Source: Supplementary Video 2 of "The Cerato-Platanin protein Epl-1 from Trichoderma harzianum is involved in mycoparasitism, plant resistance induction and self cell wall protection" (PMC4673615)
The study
T. harzianum is a biocontrol fungus that attacks plant-pathogenic fungi. Epl-1 is a small protein of the cerato-platanin family, already known to elicit plant defences. The authors delete its gene, put it back fused to GFP, and compare strains when confronted with themselves, with pathogenic fungi and with bean plants.

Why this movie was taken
It follows the tagged protein in live hyphae of the complemented strain RecEpl-1-GFP (epl-1 deletion mutant carrying epl-1 fused to GFP), at 40x. Green reports Epl-1-GFP (480 nm illumination); the frames look like a merge of green fluorescence and light field, in one panel. Hyphae grew on a thin water-agar film at 32 °C. The methods give one image every 10 min over 24 h, but the movie has 158 frames and no printed clock, so its timing is uncertain. No scale bar. Strains were filmed with or without the pathogen Sclerotinia sclerotiorum; the caption does not say which applies here.

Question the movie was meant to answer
Where in the hyphae is Epl-1-GFP found, and does its distribution change over time?

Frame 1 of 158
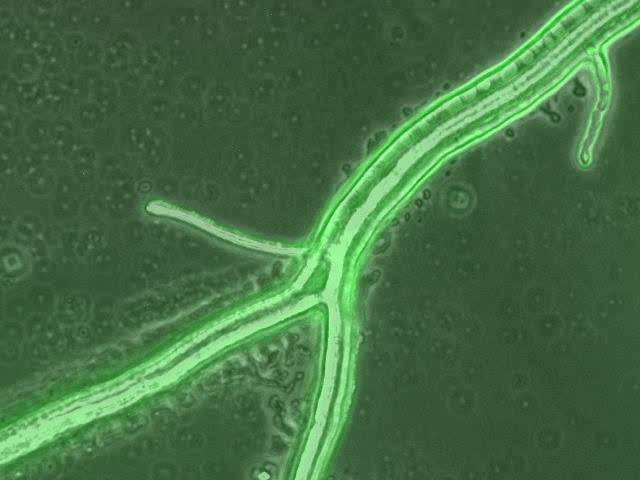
This is a living mycelium of *Trichoderma harzianum*, built of walled tubes that grow at their tips and share cytoplasm through pored septa. Cerato-platanins such as Epl-1 are small, cysteine-rich proteins that carry a secretion signal; in other fungi they are mostly secreted, with some kept in the wall (PMC4024134). In filamentous fungi generally, such cargo passes through the ER and Golgi into vesicles, many of which fuse at growing tips. Because this strain's only Epl-1 is fused to GFP, the movie can ask whether the protein stays in the cytoplasm, gathers at tips, septa or walls, or shifts as hyphae age.

At the start, several hyphae run side by side as a bundle and part at a fork, and two short, round-ended side branches extend from them, probably young. Epl-1-GFP signal runs along whole hyphae but is stronger at their margins than in their pale interiors, which are pale mainly because the light field is bright there. The light field is neutral and adds alike everywhere in the spectrum, so it cannot by itself create this excess. Wall, membrane or a thin layer of cytoplasm around vacuoles would all give such a rim. Tips are at most slightly brighter than the shafts behind them, as a rim curving round the end would be, but a distinct small spot of signal sits at the base of the branch beside the upper bundle. No hypha can be identified as *Sclerotinia*, and whether the branches are growing needs later frames.

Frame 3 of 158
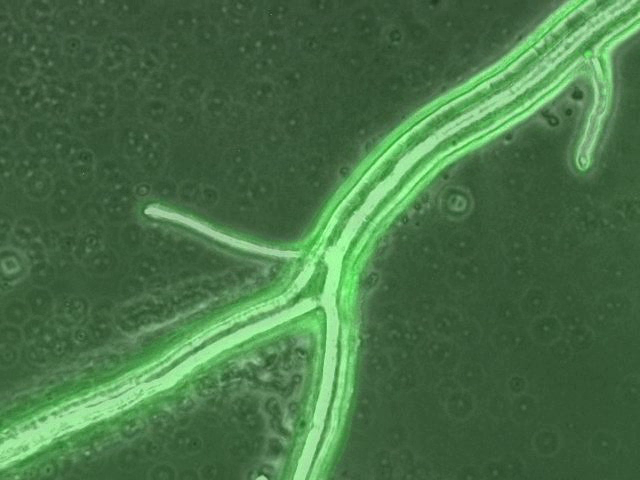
The two side branches are not measurably elongating: each round tip keeps its place relative to its parent hypha and the debris beside it. Growing *Trichoderma* tips usually advance by many micrometres in ten minutes (about 190 µm per hour in *T. reesei*, PMC12069525), so if the frames are ten minutes apart, these branches are paused or have stopped. If the interval is much shorter, growth could simply be too small to see. My earlier guess that they are young therefore has no support yet.

Epl-1-GFP still runs along the hyphae without collecting at either tip. The hyphal interiors look smoother and paler, and the cross-markings in the upper bundle fade, but nearby debris softens too, so a focus shift explains this better than protein accumulation or vacuole change. The small spot at the base of the branch beside the upper bundle stays in place but is already slightly dimmer than in the first two frames. It could be Epl-1-GFP at a septum or in a compartment, but it needs to persist before it counts as localisation.

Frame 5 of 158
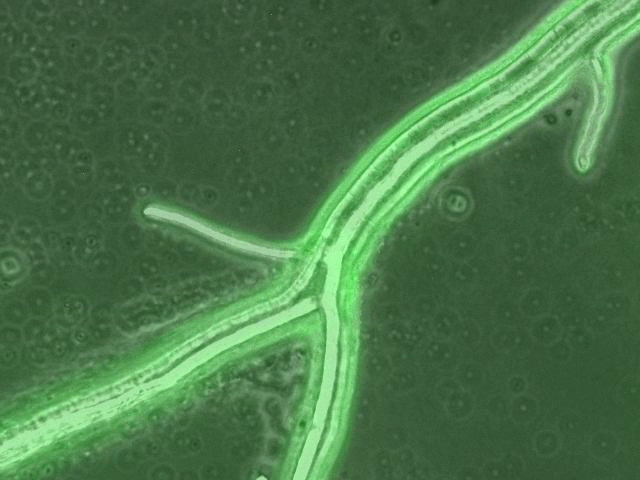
The hyphae are holding their form rather than extending. Both side branches still end where they did, which strengthens the case for paused tips if frames really are ten minutes apart, and neither tip has gathered Epl-1-GFP.

The spot at the base of the branch beside the upper bundle fades sharply by frame 4 and is gone by frame 5, so it no longer supports septal localisation. It may have been a mobile compartment or a loose particle, or it may have left the plane of focus, since the dark particles beside that branch blur over the same frames.

Epl-1-GFP signal still runs along the hyphae, while the diffuse glow flanking the lower-left bundle and the fork grows broader. Secreted protein collecting in the wall or the thin water layer could do this, as expected for a cerato-platanin. But the light-field halo, which carries no GFP, widens in step with it, so out-of-focus light is the likelier cause. The upper hypha of that bundle looks more beaded inside, perhaps from organelles or vacuoles rearranging, though the same focus change could contribute.

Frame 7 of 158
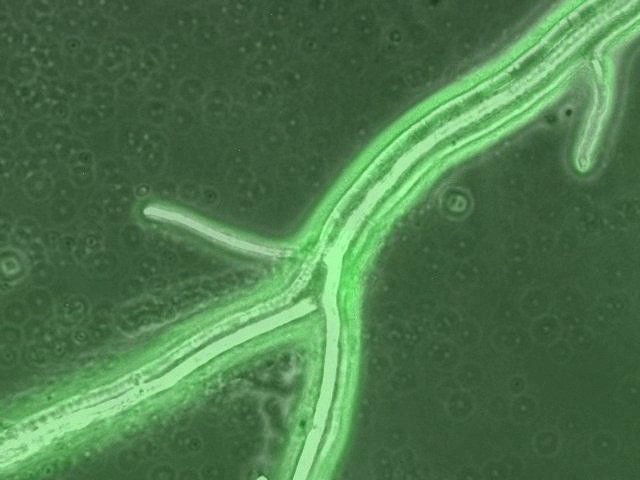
The hyphae are still not extending: both side-branch tips stay in place, and neither has gathered Epl-1-GFP. Along the lower-left bundle and in the angle of the fork, the diffuse glow widens again in small steps, continuing the earlier trend rather than flickering. Release of Epl-1-GFP into the wall or surrounding water film would fit, since cerato-platanins are typically secreted. But particles lying beside the hyphae keep blurring and the light-field halo keeps widening with the glow, so slow defocus of thick, stacked hyphae is the better explanation.

Inside the lower-left bundle, the upper hypha looks granular and beaded, and its beads and dark granules change places from frame to frame, far more than the contents of the lone branch near the fork. These are probably organelles or vacuoles moving in living cytoplasm. Its neighbour looks smooth and evenly pale mainly because the light field is near its brightest there, so this does not show that the neighbour contains more Epl-1-GFP.

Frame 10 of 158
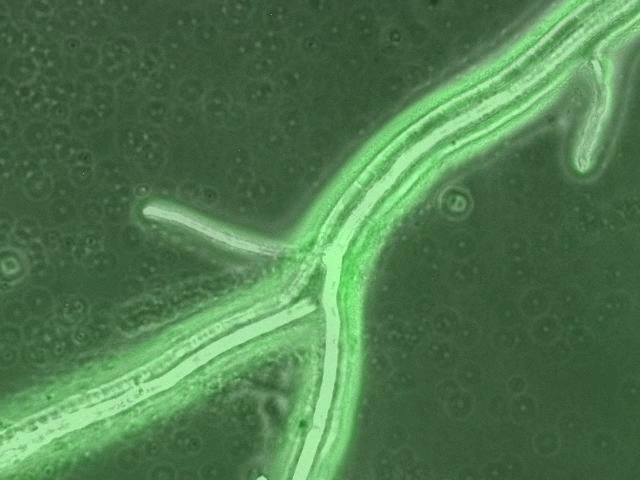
The hyphae remain alive internally but are not extending: both side-branch tips keep their places, and neither gathers Epl-1-GFP. The glow flanking the lower-left bundle and filling the fork angle broadens again. Its sum across the bundle stays about level while it spreads, the light-field halo spreads with it, and particles touching the upper bundle blur further, although dust farther out in the field stays sharp. That is what slow defocus at the depth of the hyphae would do, so this glow gives secretion no support, though a small release could be hidden within it.

The basal half of the branch near the fork becomes streaky and darker inside, while its distal part stays smooth. Elongating vacuoles or shifting organelles could cause this, as older hyphal regions are often more vacuolated, but the same focus change may reveal streaks that were already there. In the upper bundle, a fine cross-line appears just above the fork and persists over two frames. It may be a septum, but it carries no distinct Epl-1-GFP accumulation.

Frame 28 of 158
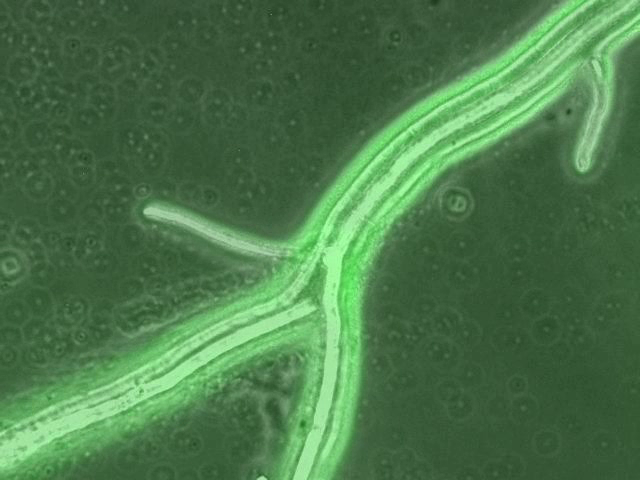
The outer hypha is alive inside although nothing extends: in its stretch along the lower-left bundle, pale rounded bodies move a hypha's width or more toward the fork between about frames 10 and 20, while a cross-line at the end of that stretch stays fixed. Vacuoles or other organelles carried through the cytoplasm would do this, and a focus change would not. Both side-branch tips hold their positions and neither gathers Epl-1-GFP, so these branches look arrested rather than briefly paused, unless the frame interval is very short.

Epl-1-GFP around the bundles does not rise steadily: the glow stays broad, then narrows a little after about frame 24 as nearby particles sharpen. At frame 28 the signal strengthens in a single step while the light field dims, in the empty surroundings as well as the hyphae. A change in image scaling explains that, not protein accumulating, and it leaves no support for gradual release.

The beaded texture of that hypha later fades to a smoother interior, while granules persist in its neighbour. The streaks in the branch near the fork now lie mostly at its base, so they did not mark progressive vacuolation.

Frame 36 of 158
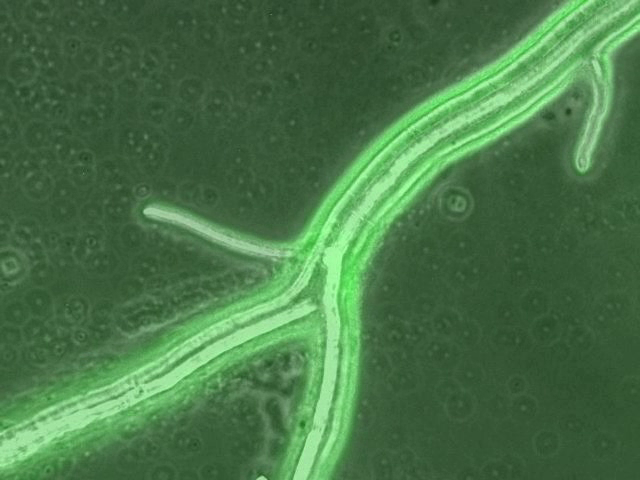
The hyphae remain non-growing, with both side-branch tips in place and no Epl-1-GFP gathering at either. Along the upper bundle, the hyphal margins gradually resolve into finer, separate lines while the surrounding glow narrows and nearby particles sharpen. Freely released protein spreading through the water film would be expected to broaden that glow, so much of the halo was probably out-of-focus light from stacked hyphae, and the case for secretion weakens further. Epl-1-GFP signal itself is strong along the bundle's outer margins, more than the neutral light-field edges can account for, so protein near the hyphal surface probably contributes. The bright patch inside the bend persists without spreading.

In the upper bundle, one or more fine cross-lines just above the fork become clearer, supporting septa that divide the hypha into compartments, still without distinct Epl-1-GFP accumulation. In the lower-left bundle, the granular stretches look smoother but a dark cluster remains, so vacuoles or organelles may be shifting, though changing focus could also hide granules.

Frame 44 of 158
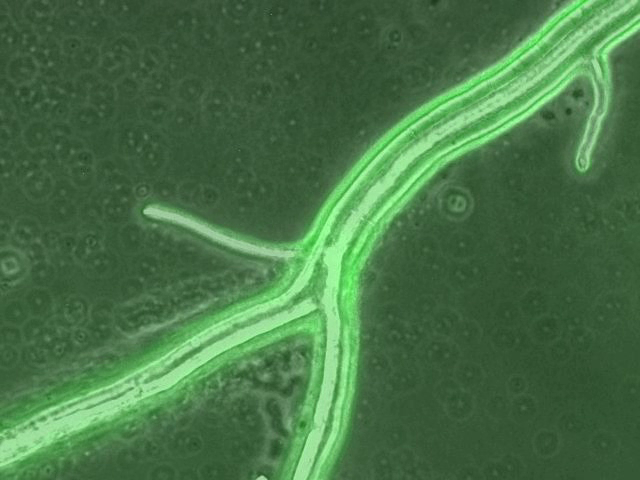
The hyphae remain arrested, with both side-branch tips in place, and Epl-1-GFP shows no new destination: it still runs along the whole hyphae without gathering at tips or at the fine cross-lines above the fork.

The hyphal margins of the upper bundle sharpen further into separate bright lines as the glow between and around them narrows. The branch beside that bundle now shows a thin bright outline around a darker interior, and its Epl-1-GFP signal is slightly stronger at both edges than at the centre. Protein at the wall or membrane, or in a thin layer of cytoplasm around a vacuole, would give such an outline. Dark particles beside this branch sharpen too, so better focus is probably revealing a peripheral signal that was already there, rather than protein moving to the edge.

The branch near the fork goes the other way: its remaining basal streaks fade, leaving a pale, smooth interior almost to its base. Vacuoles or organelles may have rearranged there, but such reversible streaking makes my earlier suggestion of elongating vacuoles less secure.

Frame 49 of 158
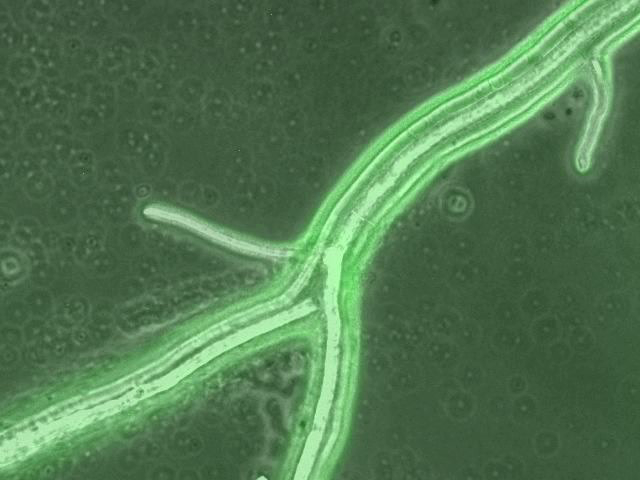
The hyphae remain arrested, with both side-branch tips in place, and Epl-1-GFP still runs along whole hyphae without gathering at tips. The signal is nearly steady until the last frame, when it drops at once along the bundle flanks and both branches. The empty surroundings turn greyer in the same step, so a changed balance between fluorescence and light field explains this better than loss or breakdown of the protein.

That shift uncovers internal structure. The branch near the fork looks streaky again, and the hypha running from its base into the lower-left bundle looks more granular. Vacuoles and organelles were probably there all along, hidden by the bright overlay, so I should not have read the smooth interior as likely rearrangement. The outline around the other branch weakens as its interior pales, which reflects the new balance and a slight loss of focus rather than Epl-1-GFP leaving its edge.

The cross-lines above the fork persist, and another shows farther up the bundle. These are probably septa, without distinct Epl-1-GFP enrichment.

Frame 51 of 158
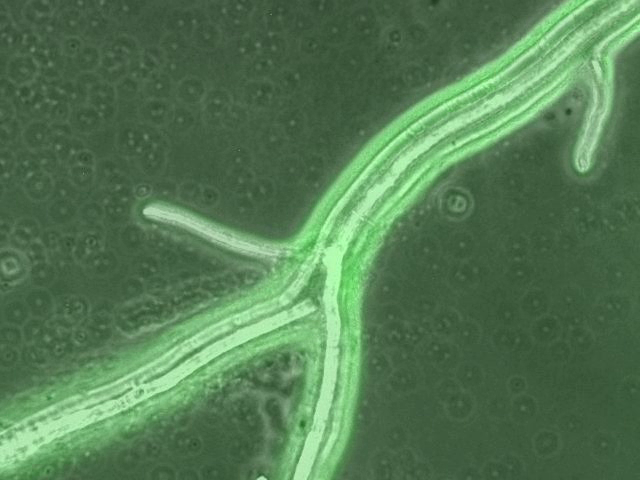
The hyphae remain arrested but their contents probably keep moving. Both side-branch tips hold their positions without gathering Epl-1-GFP, while pale segments and dark streaks are rearranged inside the upper hypha of the lower-left bundle, and the streaks in the branch near the fork change too. Vacuoles or organelles shifting in living cytoplasm would do this without changing the hyphal outline, although small focus differences could contribute.

Epl-1-GFP signal along the bundle flanks and around the fork broadens again, soon after its abrupt drop, and the fine margin lines of the upper bundle partly merge. Such a quick reversal fits changing focus or overlay balance better than protein being lost and then newly secreted; true release is not excluded.

The cross-lines just above the fork persist, supporting septa there, still without distinct enrichment. The one farther up is no longer clear at its earlier place, so I called it a septum too readily.

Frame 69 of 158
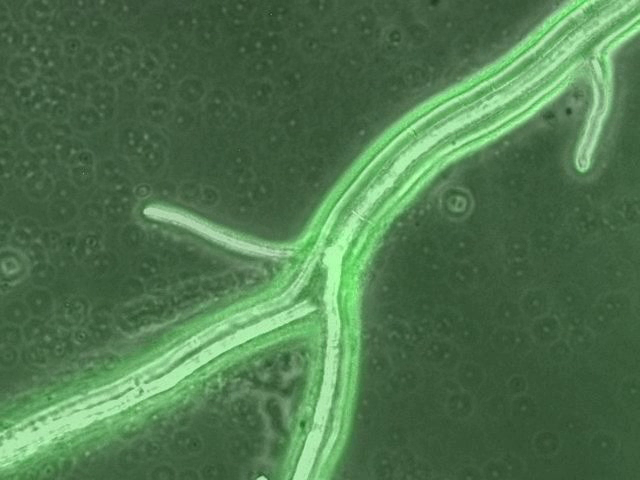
The hyphae remain arrested, with both side-branch tips in place, and Epl-1-GFP still occupies whole hyphae without moving to tips or cross-lines. The glow beside the bundles stays broad for most of the interval, then narrows late as the upper bundle's margins separate into fine lines. This repeats the earlier sharpening, and protein released into the water film would hardly retreat so quickly, so changing focus remains the better explanation. Some Epl-1-GFP could still be bound at walls or membranes.

The central hypha of the upper bundle becomes more granular, while the branch near the fork and the upper hypha of the lower-left bundle look smoother. Organelles or vacuoles are probably shifting, but focus may also reveal some contents and hide others.

The cross-line just above the fork persists, and fine lines show again farther up the bundle. Septa there are plausible after all, fading from view with focus, so the disappearance I noted was weak evidence against them.

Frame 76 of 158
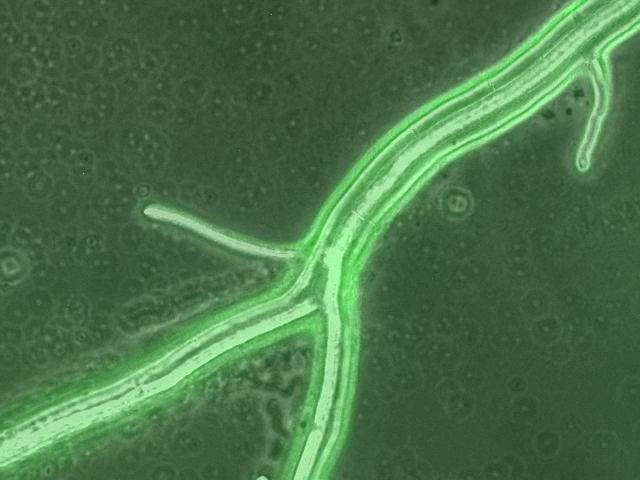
The hyphae remain arrested, with both side-branch tips in place, and Epl-1-GFP still runs along whole hyphae without moving to a tip or cross-line. The upper bundle's margins sharpen gradually, and the branch beside it regains a bright outline around a darker interior. Nearby dark particles sharpen too, so better focus is probably revealing Epl-1-GFP signal already held near the hyphal edge. The glow in the fork angle strengthens slightly; with the surroundings also shifting in tone, this does not establish secretion.

Fine cross-lines farther up the bundle become clearer, making several septa more likely, still without distinct enrichment. The dark cluster in the lower-left bundle stays at the same place, as a fixed structure such as a septum or a stable group of organelles would. The upper hypha of that bundle is also quieter than at the start: its contents now change less from frame to frame, although better focus should make movement easier to see. Traffic there has probably slowed, while the outermost hypha of the upper bundle still shifts its contents.

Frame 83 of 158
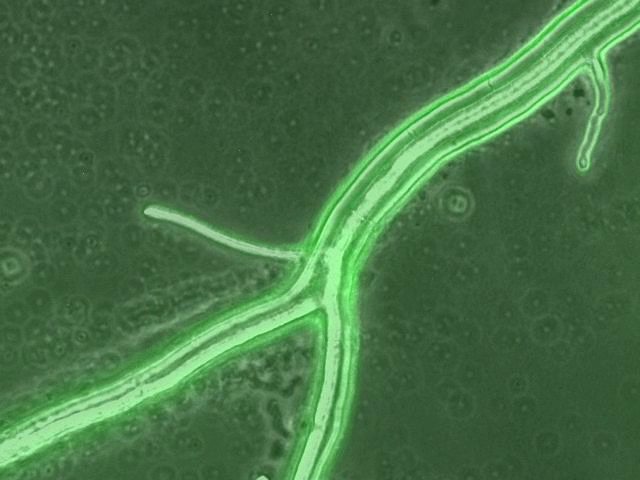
The hyphae remain arrested, with both side-branch tips in place, and Epl-1-GFP still runs along whole hyphae without collecting at tips. The branch beside the upper bundle gradually shows a sharper bright outline around a darker interior, while the branch near the fork stays pale and filled. Epl-1-GFP at the wall or membrane could outline the first branch, and so could a large vacuole pressing labelled cytoplasm to the edge. The bundle's margins sharpen over the same frames, so focus is revealing the outline, and the two branches probably lie at different depths in the film.

The glow in the fork angle narrows toward the hyphae, giving secretion no support. The cross-line just above the fork remains, and one farther up stays distinct and darkens. Septa remain likely at both, without distinct Epl-1-GFP enrichment. The dark cluster in the lower-left bundle also stays put. The outermost hypha of the upper bundle now grows quieter inside, its contents changing less between frames than before even as focus improves, so its internal traffic is probably waning.

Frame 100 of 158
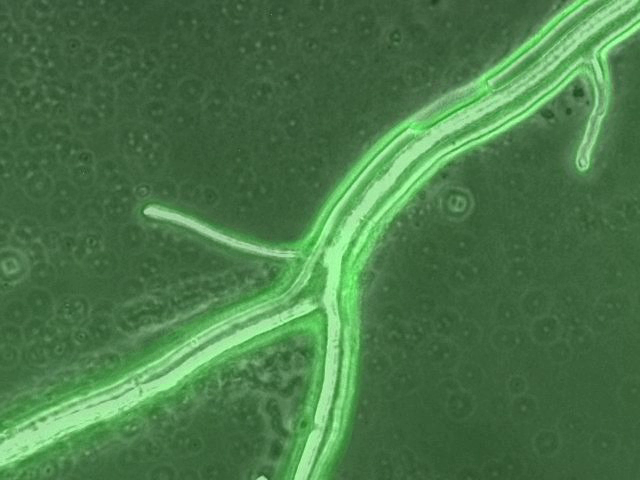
One compartment of the outermost hypha in the upper bundle abruptly loses its contents, the first structural failure of the movie. The hypha is intact through frame 98. At frame 99 a single stretch turns streaky and loses much of its margin Epl-1-GFP and light-field contrast; by frame 100 it is a pale, faint-walled ghost, while its neighbours stay filled. Loss of both argues for lysis or collapse with escape of cytoplasm rather than bleaching.

The emptied stretch ends at two places where fine cross-lines were already visible, which strongly supports septa there. Its lower end now carries a bright, rounded cap, probably the living neighbour's turgor bulging its membrane or septum into the empty space. In related filamentous fungi, Woronin bodies plug septal pores after such damage, and membrane "balloons" can form at the plugged septum (PMC5656841).

Before this, the central hypha beside it was active: from about frame 79 to 98 its granules creep toward the fork by roughly a quarter of its visible width, while the cross-line above the fork stays fixed. Slow cytoplasmic flow is a likely cause. The failing hypha also looks streakier near the fork from frame 97, though focus begins to slip then too. No cloud of released Epl-1-GFP is seen. Ageing, light stress or injury could be the cause; no attacker is identifiable. Both side-branch tips remain arrested.

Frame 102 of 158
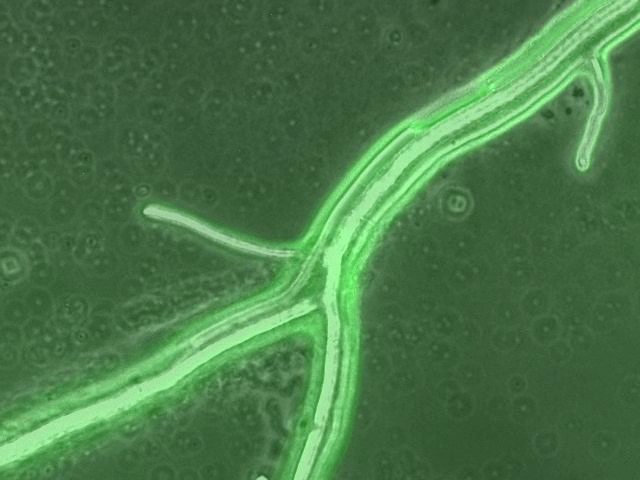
A second compartment of the damaged hypha now seems to fail. The stretch just beyond the ghost, farther up the bundle, is intact through frame 101. One frame later it loses its dark interior, crisp margins and rounded end at the septum, and becomes a diffuse band still filled with Epl-1-GFP. The signal falls by nearly a third at its outer margin while roughly doubling in the middle, so labelled material that was held at the edge has mixed through the compartment. Rupture of a central vacuole, followed by collapse of turgor, would do this. It suggests that in the living hypha much of the Epl-1-GFP lay in a peripheral layer of cytoplasm, or was only loosely held at the surface. The change begins at the septum and neighbouring hyphae stay sharp, so focus is a poor explanation.

In the same frame, the upper hypha of the lower-left bundle changes likewise beyond an abrupt boundary, probably a septum, with loss of granules and sharp margins. If this continues the damaged hypha through the fork, as seems possible, death is jumping between compartments, suggesting shared stress or ageing rather than simple spread. The bright cap at the ghost's lower end persists, consistent with a sealed, turgid neighbour. Both branch tips remain arrested.

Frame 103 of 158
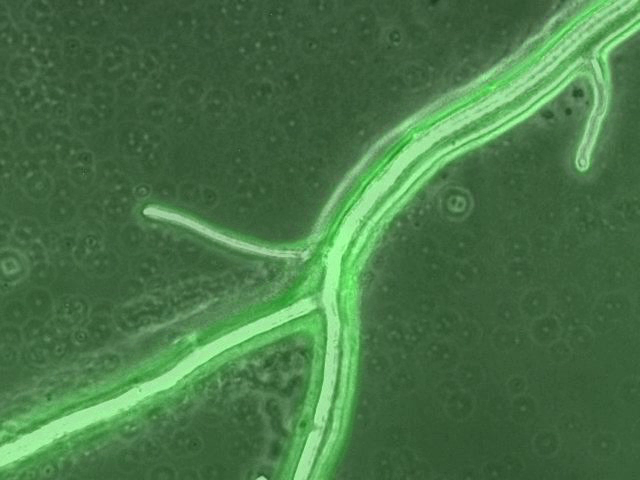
Death runs further along the outermost hypha: its next compartment, from the old ghost's lower end through the fork to the abrupt boundary in the lower-left bundle, empties within one frame. It leaves a pale, faint wall with about a quarter of its former margin signal at most, and the rounded cap collapses with it, which supports the cap having been turgor bulging from a live neighbour. The compartment farther up, diffuse but labelled one frame ago, also empties, suggesting two steps there: structure fails, then labelled contents escape. Beyond the lower-left boundary, the altered stretch loses signal along its outer side too, but keeps some beside its living neighbour.

The branch near the fork stays filled although its base now meets the emptied hypha, so a septum there probably sealed it. The central hyphae also survive.

The glow along the outer flank vanishes with the hypha's contents, so most of it came from protein held by the intact cell, not from a stable pool in the wall or water film. The ghost wall shows little bound Epl-1-GFP. In the same frame, the newly exposed flank of the central hypha brightens. Released protein could be sticking there, but an edge that now faces water may also simply look brighter, so bright margins should not all be read as wall protein.

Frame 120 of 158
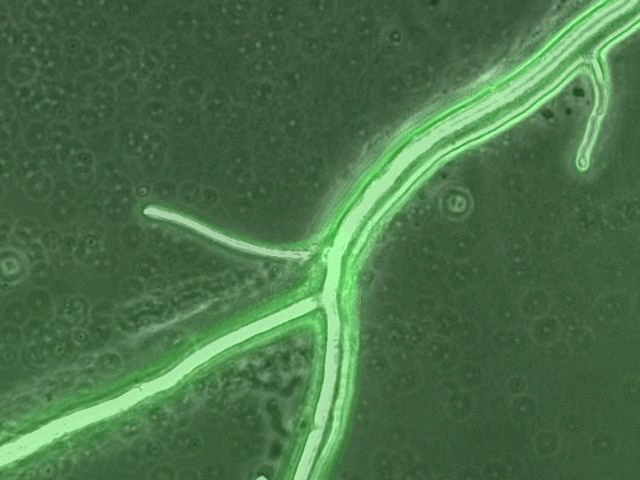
The dead hypha decays further while its neighbours survive. After emptying, its wall loses the smooth tube outline it had beside the upper bundle and becomes faint, frayed streaks. Collapse without turgor probably contributes, and self-digestion by wall-degrading enzymes is possible but untested. In the lower-left bundle, the boundary of the altered stretch becomes hard to find, but its remaining signal does not leak away gradually: it stays level, then drops only when the whole field does.

The failure is also not over. In the companion low-magnification film of these same hyphae, the next compartment up, beyond this field, empties at frame 107, again ending at a septum that had held until then.

Signal returns modestly over the emptied outer flank by frame 106, without the hypha refilling, as focus softens. It then falls in one step at frame 112, together with the empty background while the light field brightens, so changing focus and image scaling explain this better than release and loss of protein.

The branch near the fork remains filled, further supporting a sealed base. Both tips remain arrested, without Epl-1-GFP enrichment.

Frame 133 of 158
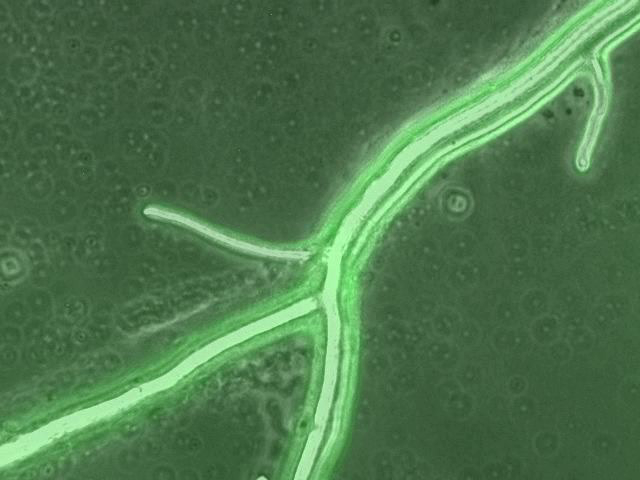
The surviving hyphae stay intact beside their dead neighbour, so death has not visibly spread sideways through the bundle. The central hyphae and the branch near the fork keep their Epl-1-GFP signal and outlines, as expected if walls and sealed septa isolate them. The dead hypha does not refill, and its frayed wall remains as faint streaks, with little further breakdown visible.

Epl-1-GFP signal beside the upper bundle stays narrow until about frame 127, then broadens over the emptied flank and blurs the fine margin lines. This is the second such return since the hypha emptied, and similar swings preceded its death, so changing focus or overlay balance explains it better than a fresh burst of secretion. Some protein from living neighbours could still contribute.

A fine cross-line is visible in the central hypha above the fork, probably a septum, without distinct Epl-1-GFP enrichment. Both side-branch tips remain arrested and unenriched, so surviving compartments retain labelled protein without resuming visible growth.

